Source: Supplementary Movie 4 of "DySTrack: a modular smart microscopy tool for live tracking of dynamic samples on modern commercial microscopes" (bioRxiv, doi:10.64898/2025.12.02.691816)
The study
The authors present Python software that analyses a quick prescan during a time lapse and repositions the microscope before each main scan. They test it on moving tissues in zebrafish and chick embryos.

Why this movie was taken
It is the chick test case, Hensen's node (the gastrulation organizer at the tip of the primitive streak). Embryos were electroporated at stage HH3+ with ubiquitously expressed H2B-EGFP, grown in New culture for 8 h, then imaged through the endoderm at 38°C. Green is H2B-EGFP, marking nuclei of electroporated cells (mosaic); grey is transmitted light. Each frame is a maximum z-projection (3 µm steps, 20X confocal) stitched from three overlapping tiles; anterior is left, posterior right. The rightmost tile is the tracked node position and the other two shift with it, so the view is not fixed relative to the embryo. One frame per 10 min; printed clock 0-1310 min. Printed scale bar 100 µm (the legend says 200 µm).

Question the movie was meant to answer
How do the labelled cells and surrounding tissue change over time, and where does the node region lie in the software-adjusted view?

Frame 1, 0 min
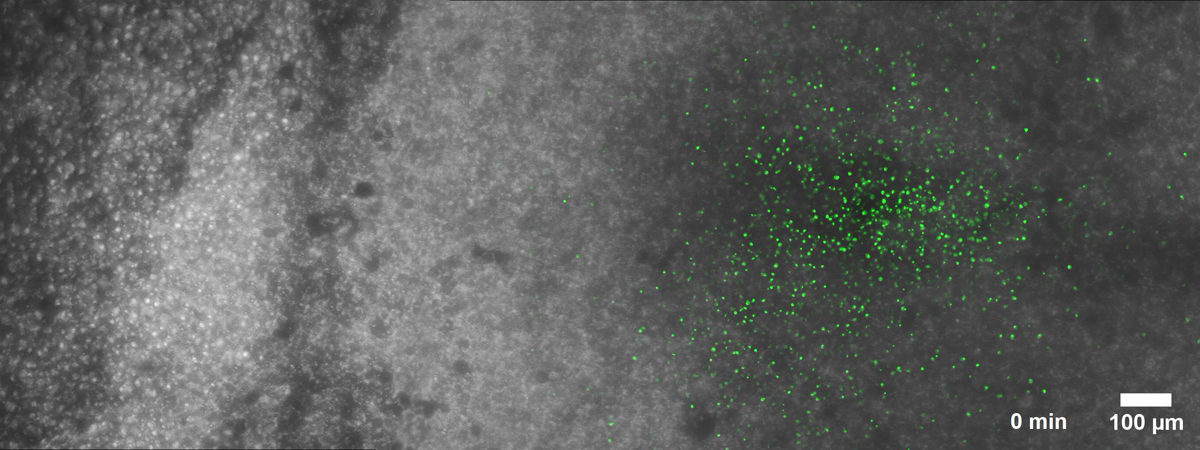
This is a gastrulating chick embryo seen through its endoderm, with Hensen's node, the organizer at the tip of the primitive streak, somewhere among the labelled cells. In chick embryos generally, epiblast cells ingress through the node and streak to form endoderm and mesoderm. The node later regresses posteriorly, leaving notochord in its wake while the overlying neural plate narrows and lengthens. The experiment asks whether the microscope can follow that retreat while H2B-EGFP, carried by chromatin and inherited at division, reports where electroporated cells and their descendants go.

Regression cannot be judged from one frame. Hundreds of labelled nuclei form a dense group, slightly elongated along the anterior-posterior axis, within the tracked tile, and thin out into a wide scatter anteriorly and to both sides. The dense group probably marks the node and anterior streak, although its density also reflects where the DNA entered, and no pit or groove is distinct. The projection merges the germ layers, so a nucleus cannot be assigned to one.

Far anteriorly the tissue is almost unlabelled. The close-up shows it packed with refractile globules, probably yolk-rich cells near the area opaca margin, which grade into finer-grained tissue toward the node. No axial rod or head fold is evident yet.

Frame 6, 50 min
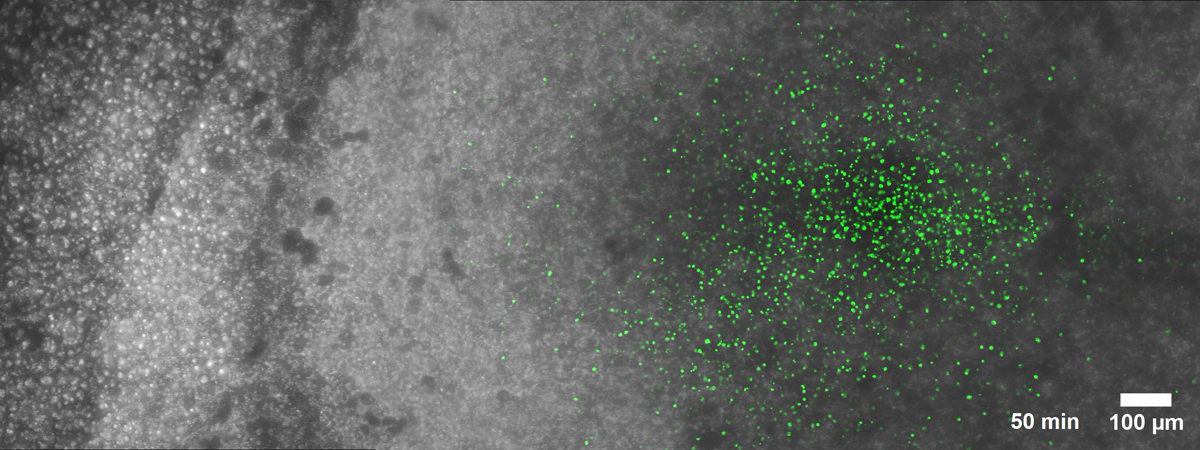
The tissue ahead of the node is moving forward while the node itself stays put. The dark, thick tissue under the dense H2B-EGFP cluster holds its place, while dark patches near the yolky margin and just anterior to the labelled cells advance steadily by roughly 70-80 µm on the printed scale. In the companion movie, which shows this embryo at its true stage position (Movie 5), the tracked view is still within about 10 µm of where it began, so this is forward extension and not yet node regression. In chick embryos generally, the first axial mesendoderm migrates anteriorly from the node before regression starts (PMC13192143), which may be what is happening here; spreading of the epiblast and area pellucida could contribute.

More H2B-EGFP nuclei are visible in the dense group and in the anterior and lateral scatter. Much of this gain comes within the first 10-20 min, too fast for division alone, so it probably combines maturing EGFP with better focus; divisions may add to it. The foremost nuclei advance at nearly 2 µm/min. Some of the faint nuclei farther anteriorly may be ingressed endoderm or mesoderm cells spreading out, but others could simply have become detectable. The cluster remains broad, with no axial rod.

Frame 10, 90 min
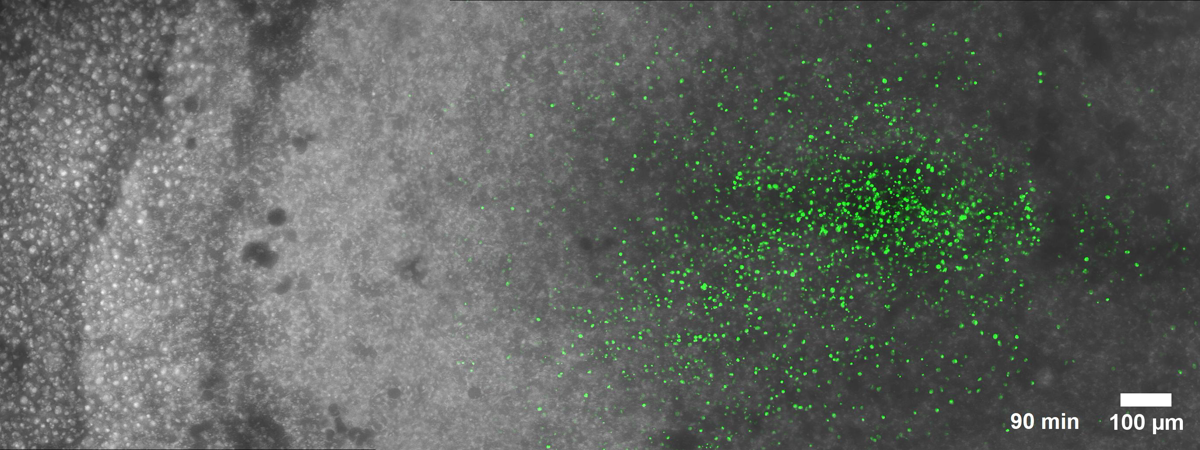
The node is starting to retreat while the tissue ahead of it still moves forward, so the region between them stretches from both ends. The dense H2B-EGFP cluster barely moves in its tracked tile, but in the companion movie at true stage position (Movie 5) that tile has itself shifted posteriorly by about 40 µm since 50 min. Forward displacement in the tracked view grows with distance from the cluster: roughly 50 µm for the dark patch just ahead of the labelled cells, about 75 µm midway, and 80-100 µm at the yolky margin. About 40 µm of each is therefore the node leaving, and the remainder, largest at the margin, is real forward movement of the anterior tissue.

The labelled cells share this flow. The anterior scatter reaches farther forward at about 2 µm/min in the tracked view, and a short band of nuclei now trails ahead of the dense group. These are probably cells carried with, or migrating through, the extending tissue; their germ layer is unknown. The cluster is slightly longer, but no notochord-like rod is visible.

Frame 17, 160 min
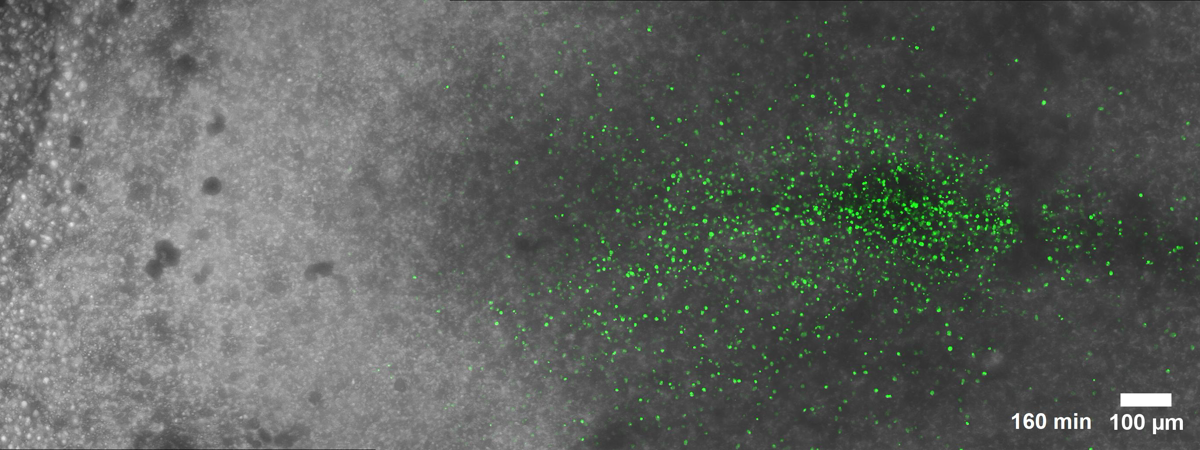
Node regression is now under way and has become the main source of axis lengthening. In true stage position (Movie 5), the dark thickening under the dense H2B-EGFP cluster retreats by about 130-145 µm, roughly 2 µm/min, and the tracked view follows it. Relative to the cluster, the patch just ahead of the labelled scatter moves forward about 130 µm, so it hardly moves on the stage; the midway patch gains about 180 µm and the yolky margin at least 200 µm, so the area pellucida still advances by some 50-70 µm. The embryo is therefore lengthening mostly because its node moves back, with a smaller forward push.

The labelled population stretches too, and narrows slightly: its side-to-side spread falls by about a tenth while its length grows, an early sign of convergent extension. Behind the core, past a narrow dark gap, more nuclei appear in a sparse axial band, probably primitive streak cells uncovered as the view moves posteriorly. The gap is continuous with a blurred dark patch beside the axis, so it is probably overlying or thicker material and not a node pit. No notochord-like rod is visible.

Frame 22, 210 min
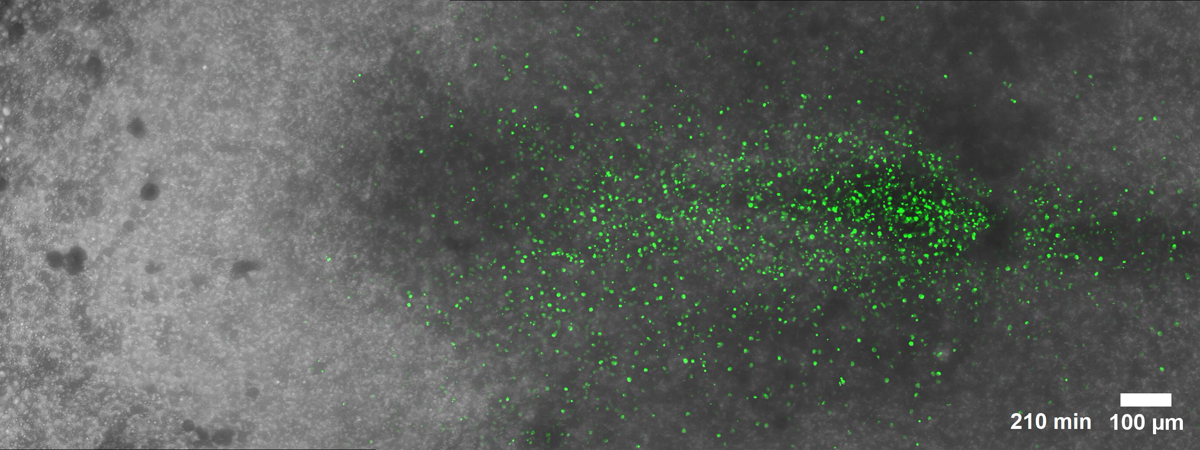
The node keeps retreating, and labelled cells are being left strung along the axis ahead of it. In true stage position (Movie 5), the dark thickening moves back by about 115-135 µm, near 2.5 µm/min, and holds its place in the tracked tile. Leading H2B-EGFP nuclei gain about 165-170 µm on the view, which leaves a true forward advance of only about 50 µm. The core's posterior tip gains about 55 µm on the view, so on the stage it too moves back, but more slowly than the node. Speed thus grades smoothly from node to head, as expected if tissue is laid down in the wake of a moving node.

Leading nuclei move only about 10% faster than the surrounding tissue, so shared flow explains most of their motion. One leading nucleus becomes a close pair, probably by division. The population keeps lengthening and narrowing, supporting convergent extension.

The core tapers toward the dark gap behind it, and labelled cells beyond the gap form a longer, more continuous axial band, probably streak. The gap itself still joins the dark patch beside the axis, which argues against a pit. No rod is visible.

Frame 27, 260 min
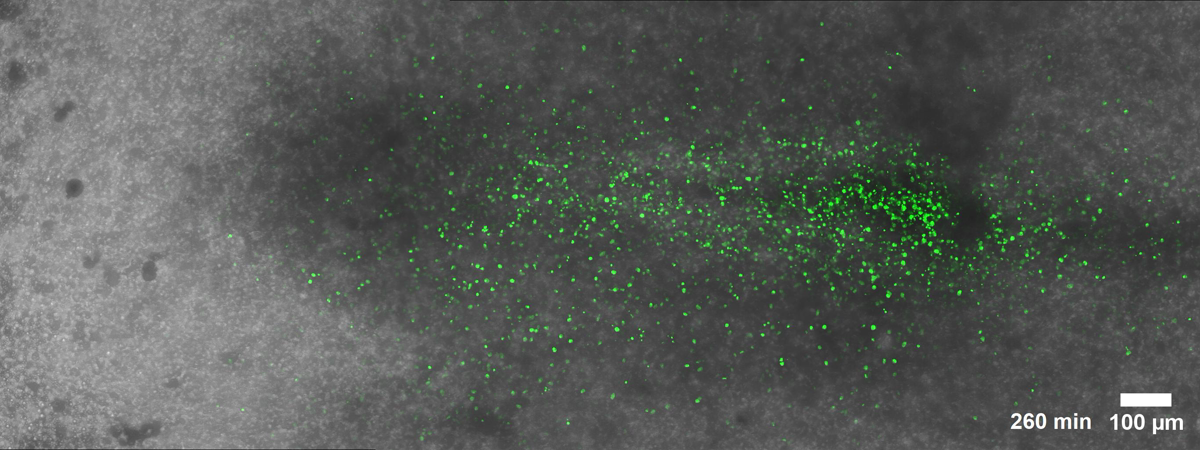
The axis keeps lengthening from both ends, chiefly by node retreat. The dark thickening that marks the node moves back by about 125 µm in true stage position (Movie 5), again near 2.5 µm/min. Foremost H2B-EGFP nuclei advance about 195 µm in the tracked view, cells midway about 140 µm, and the core's posterior tip about 75 µm. On the stage this means the foremost cells go forward by some 65 µm, midway cells hardly move, and the core drifts back more slowly than the node. Spacing therefore opens along the whole group as cells drop out of the node region. The leading nuclei keep nearly the same pace as the dark patch beside them (about 185-190 µm), so they ride a shared tissue flow. Fainter nuclei also appear in the darker tissue ahead, probably a mix of cells spreading forward and cells coming into focus.

The labelled population narrows as it lengthens, as convergent extension would produce. Posteriorly, labelled cells now run along one flank of the dark gap, linking the core to the axial band behind. The gap remains part of the dark patch beside the axis and retreats more slowly than the node, so it is unlikely to be the pit. No notochord-like rod is visible.

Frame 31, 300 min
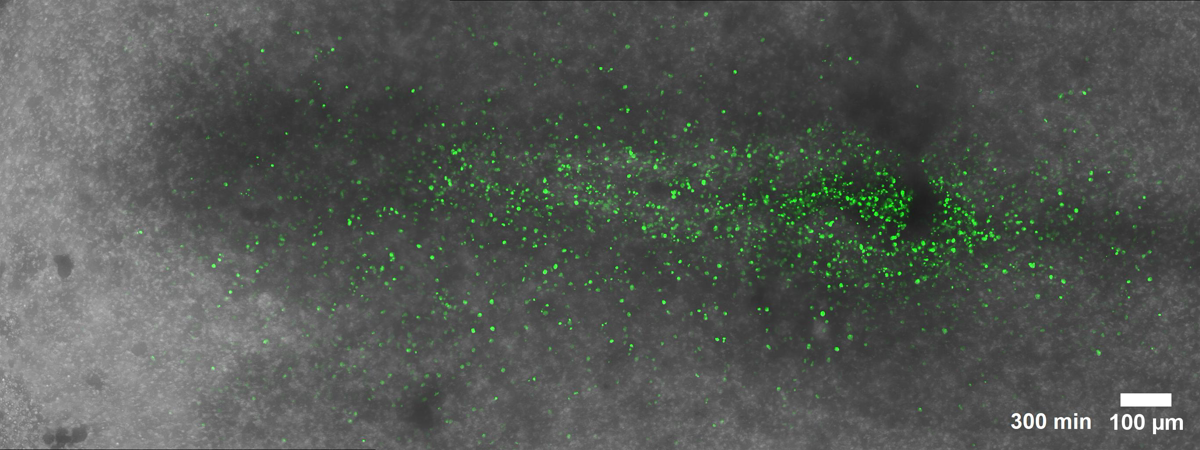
Node regression continues at about 3 µm/min: the dark thickening moves back by about 115-135 µm in 40 min at true stage position (Movie 5). Far-anterior tissue and its H2B-EGFP nuclei move forward by about 50 µm over the same time, so the axis stretches from both ends and the labelled population lengthens by roughly 180 µm. Leading nuclei stay within about 10 µm of a nearby dark patch, supporting tissue flow over independent migration.

Labelled cells now border the dark gap on several sides, and those behind it are denser and closer to its edge. This resembles a node pit ringed by cells, but the gap moves forward relative to the tracked node thickening and still joins the dark patch beside the axis. It is more likely a shadowed or unlabelled stretch of tissue that the node is overtaking, so the cells around it need not be converging on it or ingressing.

One far-anterior cluster of tiny H2B-EGFP specks travels together, probably a fragmented, dying nucleus. No notochord-like rod is visible.

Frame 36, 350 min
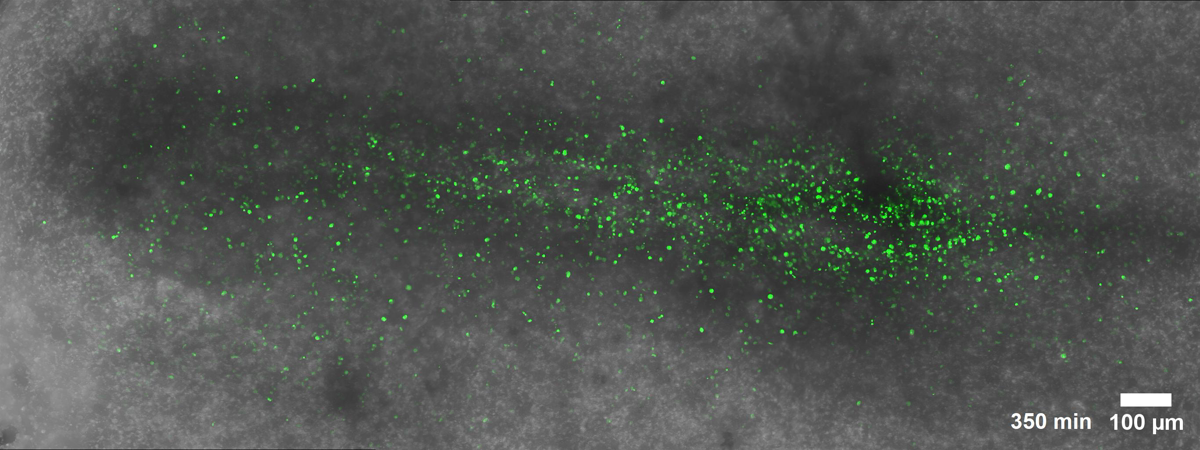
The node retreats by another 135-145 µm in true stage position (Movie 5), near 2.7 µm/min, while tissue and H2B-EGFP nuclei far anteriorly advance about 50 µm. Labelled nuclei and the tissue texture around them keep the same pace to within about 10%, so a common flow carries both. The labelled population lengthens by about 150 µm and becomes slimmer, continuing convergent extension.

The dark gap now lies just ahead of the darkest axial thickening, whereas at 300 min it lay slightly behind it. The node has therefore passed it, and the gap is not the node pit. The node is better marked by the thickening itself, which stays in the tracked tile with the streak behind it. Around it the anterior part of the labelled core loosens, while cells become more concentrated along one flank and behind the gap. This fits cells being left ahead of the node while others travel back with it, although ingression remains unseen and no notochord-like rod is visible.

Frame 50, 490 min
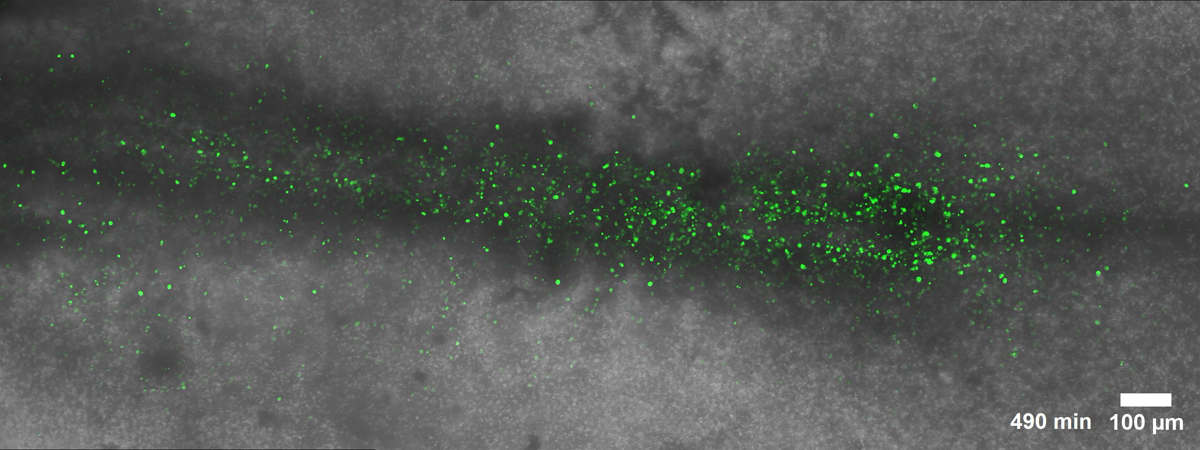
The node regresses steadily and the first somites begin to form in its wake. The H2B-EGFP cluster, now a distinct ring around the dark node thickening with the primitive streak trailing behind, stays in the tracked tile while moving back by about 360-385 µm in true stage position (Movie 5), near 2.7 µm/min. Tissue farther forward recedes in the view by roughly 370-460 µm, of which no more than about 100 µm is its own forward movement, so node retreat does most of the lengthening.

Small bright indentations open along the flanks well ahead of the node, first on one side at about 410 min and on both by 490 min, with about two per side. They keep their spacing and hardly move on the stage, which fits the first intersomitic clefts. A curved anterior border, probably the forming head fold, sharpens near 390-410 min and then leaves the view.

Between the cluster and the departing anterior cells, labelled cells line two axial rows flanking a sparsely labelled midline. These may be paraxial or neural cells beside unlabelled notochord, but the layer is unresolved. The dark axial territory narrows as it lengthens, supporting convergent extension, probably of the neural plate.

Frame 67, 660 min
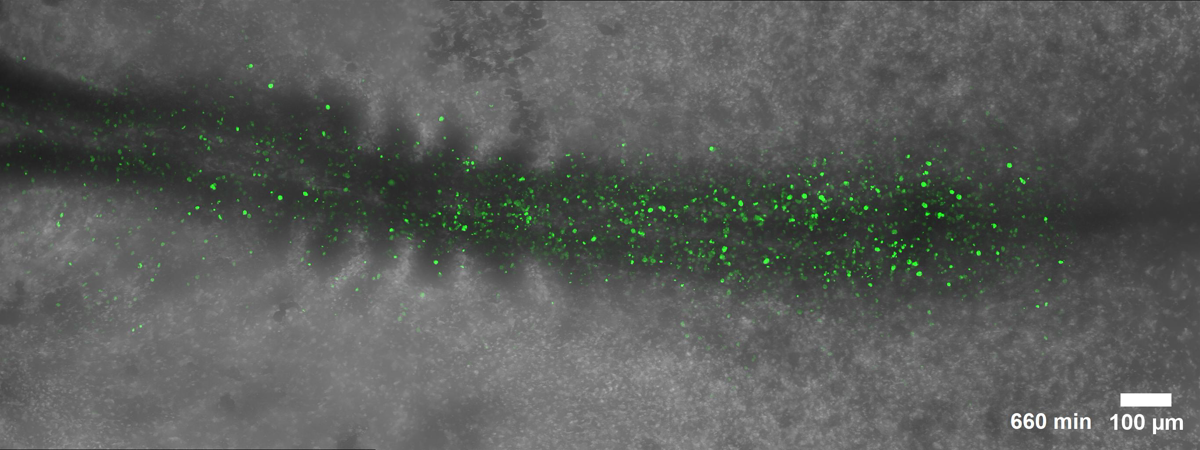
The embryo is segmenting. The bright indentations along both flanks deepen into clear clefts, and new ones open behind them, nearer the node, so that four or five per side are visible by 660 min, spaced roughly 100-130 µm apart. These are probably the clefts between the first somites. About two are added in 170 min. In chick embryos the first five clefts form one after another about every 75 min, slowing to about 90 min later (PMC11025740), which fits this pace.

The H2B-EGFP cluster keeps its place in the tracked tile while the somite clefts recede forward by about 460 µm, near 2.7 µm/min. In true stage position (Movie 5), about 415 µm of this is the view following the node back, and the somites themselves creep forward only about 45 µm. The branching dark patch beside the axis recedes less, about 380-400 µm, so it probably lies in another layer, perhaps endoderm, or in less extended lateral tissue.

Most labelled nuclei lie medial to the clefts, still flanking a sparse midline, which makes neural or medial somite identity more likely. The cluster loosens, leaving cells along the lengthening axis. Anteriorly, two dark ridges sharpen, probably rising neural folds.

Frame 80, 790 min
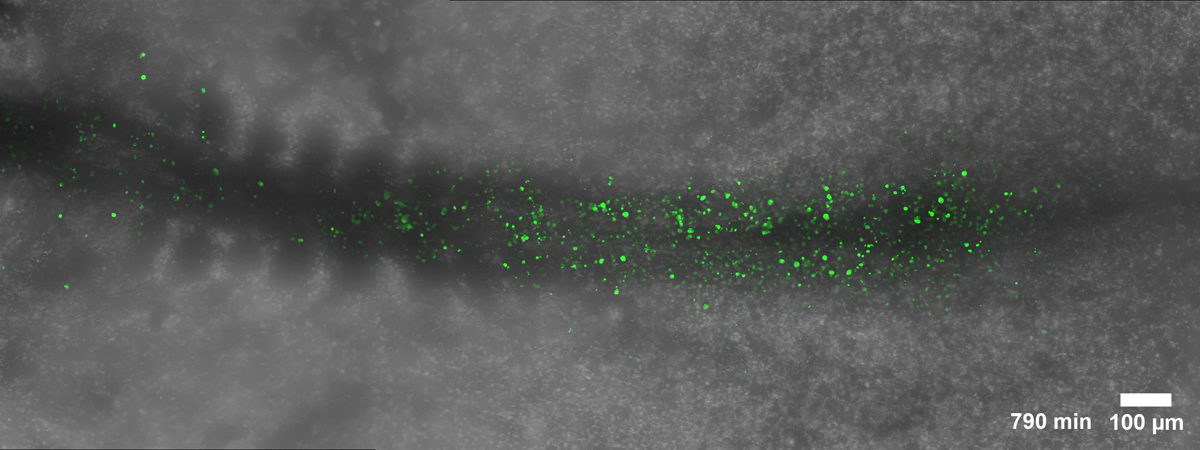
The axis is still lengthening behind the first somites. The somite clefts recede from the node cluster by about 250-300 µm, roughly 2 µm/min, yet keep similar spacing, so growth lies mainly in the unsegmented tissue between them and the node. In true stage position (Movie 5) the somites hardly move and the node retreats by about 250 µm, so this lengthening is almost all node regression. There the H2B-EGFP population grows sparser as it is drawn out, while the cluster stays within about 50 µm of its place in the tracked tile.

Segmentation probably continues. Behind the last deep cleft, a fainter constriction appears from about 740-770 min on both flanks, roughly 120 µm farther back, consistent with one more somite pair at about the usual chick pace. Progressive defocus softens it, and also explains much of the dimming of somite-level nuclei after 770 min.

Anteriorly, the lighter gap between the dark ridges narrows from about 720 min, until one dark band crosses the forward edge. The neural folds are probably approaching each other; fusion is unresolved. Just ahead of the node, a dark midline wedge sharpens between the two labelled rows, perhaps notochord or neural groove.

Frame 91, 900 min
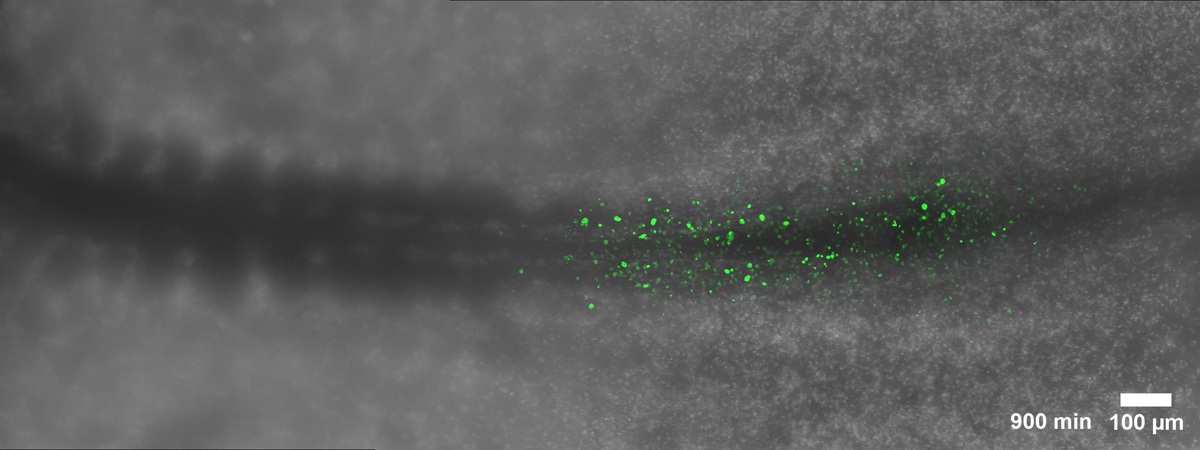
The axis keeps extending, and the stretch is concentrated just ahead of the node. In true stage position (Movie 5) the node retreats by about 250 µm, near 2.3 µm/min, while the somites stay almost still. One lateral H2B-EGFP nucleus, about 500 µm anterior to the node cluster, moves forward in the view by roughly 230 µm, almost matching the somite clefts (about 240 µm), while the cluster drifts forward only about 40 µm. The tissue between that nucleus and the somites is therefore left behind nearly as a block, and lengthening happens in the last few hundred micrometres before the node, with the dark streak behind it.

The anterior cells have probably not died or lost their reporter. Nuclei vanish at somite level first and farther forward by 860 min as the tissue blurs, so the thickening or bending axis has probably left the imaged depth. Through this blur, faint evenly spaced constrictions still show behind the last deep clefts on both flanks, roughly 100-120 µm apart, so probably two more somite pairs have been added; an exact count is not possible.

From about 840 min, two pale lines bracket the midline ahead of the labelled cells, possibly boundaries between the neural tube or notochord and presomitic mesoderm.

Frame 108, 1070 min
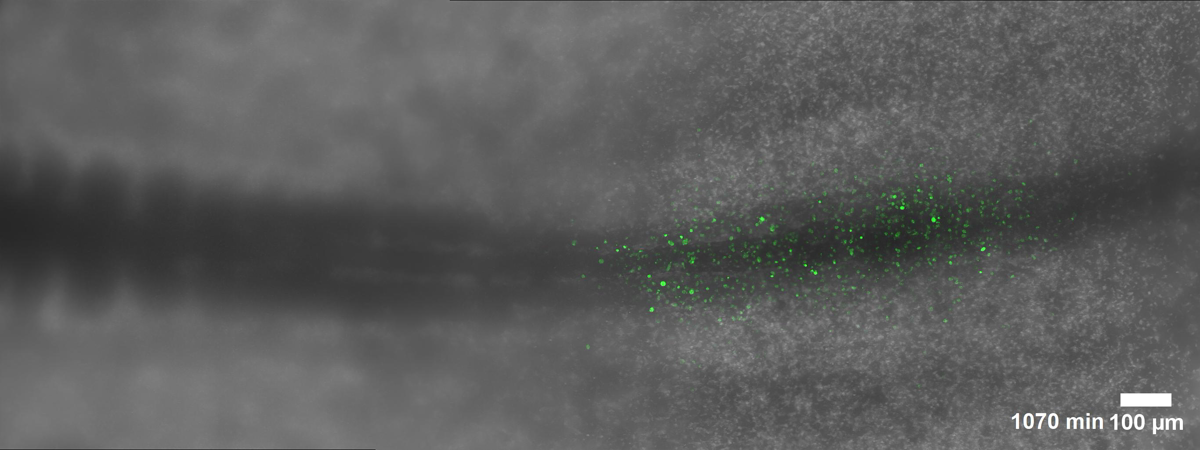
The axis is still extending, but the node is slowing. In true stage position (Movie 5) it retreats by about 215-240 µm over 170 min, averaging 1.3 µm/min. The somite clefts advance about 240-260 µm in the tracked view, slowing from more than 2 µm/min before 930 min to roughly 1 µm/min after 1010 min, while the H2B-EGFP cluster drifts forward only about 45 µm in its tile. Labelled nuclei between them travel an intermediate distance, roughly 130-180 µm, so stretch is still spread between cluster and somites. The visible front of the labelled population does not advance, as its leading cells pass into blurred tissue.

The deepest clefts still in view are those already formed early, now about 130 µm apart. Fainter constrictions behind them persist in place, supporting continued segmentation earlier, but blur prevents recognising any newly added pair.

Behind the cluster, the dark streak tissue broadens, possibly thickening toward a tail bud, although tissue tilt could do the same. Many small nuclei sharpen abruptly at 1070 min, which suggests refocusing rather than division.

